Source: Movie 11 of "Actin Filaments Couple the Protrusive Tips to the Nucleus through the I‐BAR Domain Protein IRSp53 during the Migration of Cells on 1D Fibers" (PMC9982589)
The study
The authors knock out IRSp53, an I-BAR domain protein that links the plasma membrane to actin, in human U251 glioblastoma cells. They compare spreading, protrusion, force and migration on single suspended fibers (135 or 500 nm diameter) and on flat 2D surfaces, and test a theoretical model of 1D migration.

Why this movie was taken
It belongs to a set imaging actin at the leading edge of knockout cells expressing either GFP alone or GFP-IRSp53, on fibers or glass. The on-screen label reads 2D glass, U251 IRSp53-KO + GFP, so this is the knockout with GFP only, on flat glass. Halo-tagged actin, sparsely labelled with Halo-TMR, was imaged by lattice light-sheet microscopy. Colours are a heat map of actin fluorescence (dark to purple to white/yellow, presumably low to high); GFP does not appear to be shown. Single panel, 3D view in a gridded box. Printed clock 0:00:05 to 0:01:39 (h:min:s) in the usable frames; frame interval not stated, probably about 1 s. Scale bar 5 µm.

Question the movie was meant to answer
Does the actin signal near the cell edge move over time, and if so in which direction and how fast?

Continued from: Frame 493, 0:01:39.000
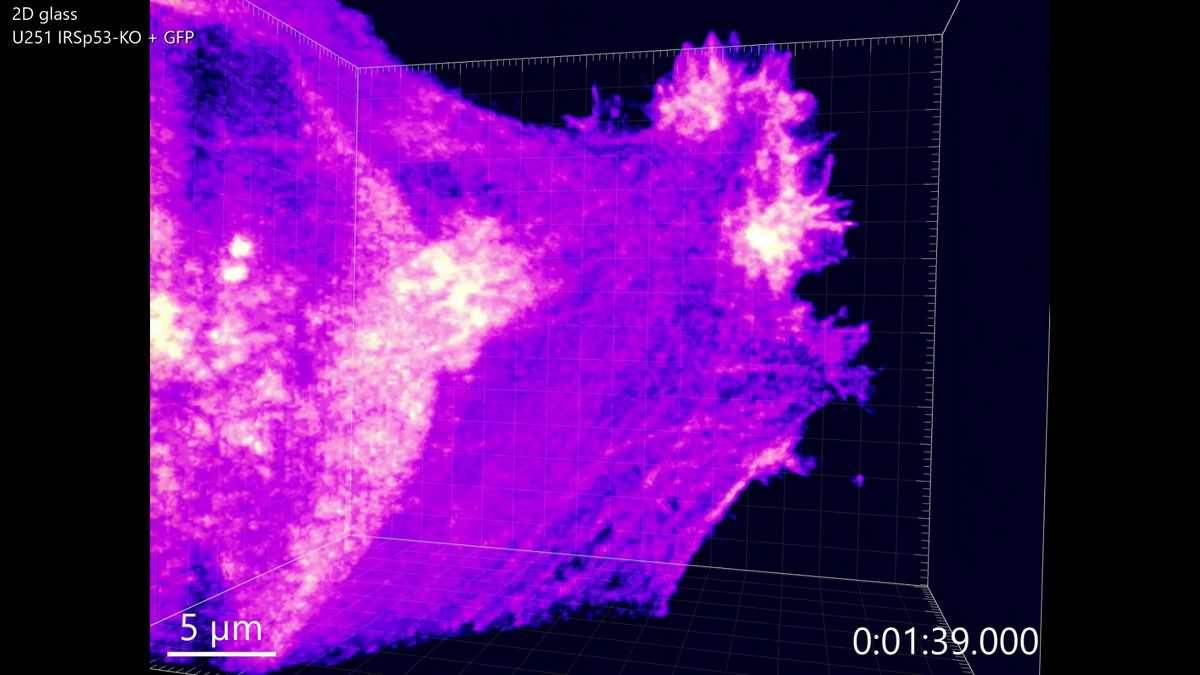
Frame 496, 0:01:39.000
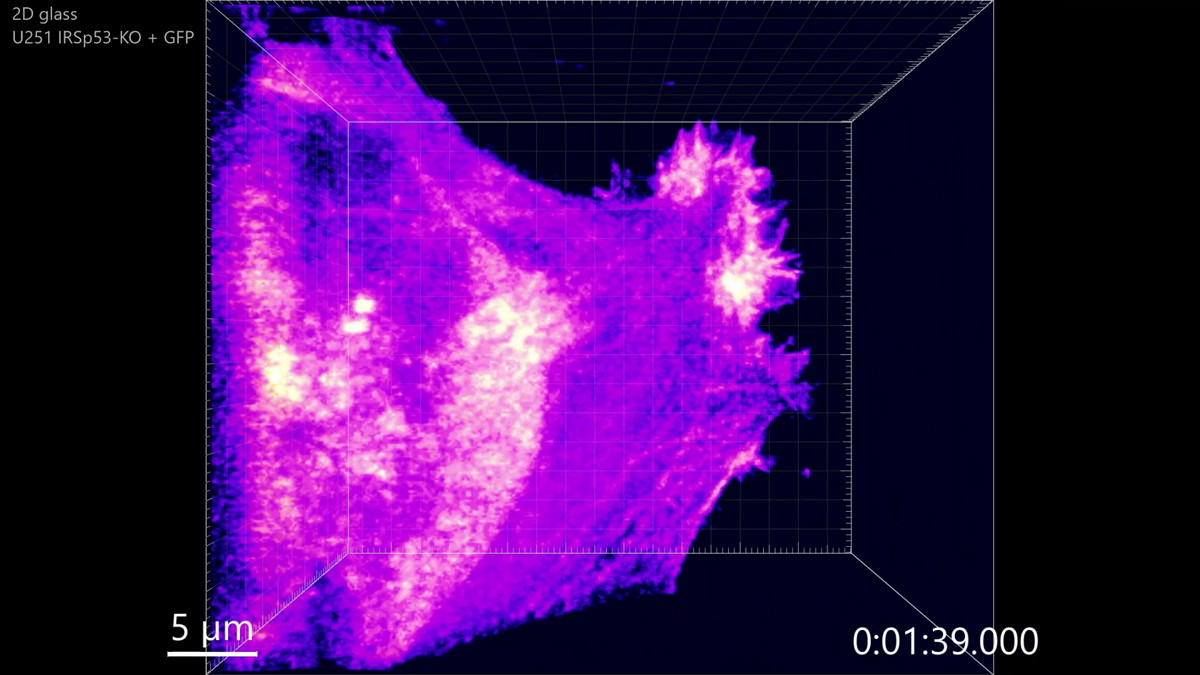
The knockout cell is still held at 99 s, so no actin flows and no edge advances here. The cap's ribs, the pointed corner, the flank bundle and the fragment on the glass keep their arrangement as the view pulls back and turns further.

The turn supports the layering inferred at 5 s. The body's front swings well forward over the lamella, now flanking and partly merging with the lobe at its foot, while the lobe hardly shifts relative to the cap. The lobe therefore probably lies close to the thin sheet, as a low ruffle or cortical fold, and the front well above it. The two compact spots shift less than the front, so they probably sit lower in the body, although perspective leaves their depth uncertain.

A wider actin-poor zone opens between the spots and the front. The body's actin may thus be concentrated in a raised cortical shoulder around an organelle-filled interior, though the front could still be partly a cut face of the imaged volume.

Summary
The knockout glioblastoma cell keeps a broad lamella on glass and remodels its actin-rich front through brief, local cycles. In other migrating cells, assembly pushes the membrane while disassembly and myosin-driven flow clear filaments; here the movie shows only the resulting actin changes. After the opening turn at 5 s, the cap thickens by 15 s, sends out a new point by 27 s, pushes a retreated stretch outward by 40 s and withdraws its edge by about 53 s. The pointed corner extends a filopodium-like finger from 46 s and loses it by 65 s. The inward curve fills from about 55 s and the lower cap from about 65 s; a veil withdraws by 89 s, then the lower cap edge advances again as its ribs separate by 99 s. Matching views at 5 and 99 s show a local net gain: the lower cap and inward curve end about 1-2 µm further out, while the upper cap's flank and the pointed tip have pulled back. The broad cap has become two dense foci joined by a narrower rim. The flank bundle largely persists.

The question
Yes, in part of the edge. After allowing for the slow turning of the view, actin features in the upper cap (the part away from the inward curve) move inward relative to the lamella at about 1 µm/min on average, fastest near 2 µm/min at 40-53 s and unresolved in some intervals; one bright ridge moves inward at 2-3 µm/min from 20 to 55 s. This inward movement also appears while that edge is not retreating, so it probably reflects retrograde flow, and it lies within the tens of nm/s typical of XTC cells and fibroblasts (PMC8553091). The lower cap core shows no rearward drift by the same measurement. That does not exclude flow there, because rapid assembly and disassembly could hide it. Edge movement is faster: stretches advance or retreat by about 1 µm over roughly 10-13 s, or about 5 µm/min. Speeds are approximate because the view is in perspective, and one cell cannot show what losing IRSp53 changes.

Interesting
1. A low, actin-rich lobe at the foot of the body grows from a patch of about 4-5 µm² (5-25 s) to about 28 µm² by 97 s. It could be a dorsal ruffle, macropinocytic fold or cortical bulge. I am confident it grows, but unsure what it is. Side views with a membrane marker and dextran uptake would help.

2. The two compact spots in the body do not hold their places: in matched views, their separation falls from about 4 to 1.2 µm and the larger shrinks. If they are the same structures, they could be moving actin-coated vesicles or aggregates. Confidence is low; continuous tracking with endosome markers would test this.

3. The fragment outside the cell ends roughly 1 µm closer to the flank in matched views, moving mostly between about 30 and 60 s. A thin tether may be pulling it, or it may be drifting debris. Confidence in the movement is moderate; a membrane marker and laser cutting of any tether could distinguish these.

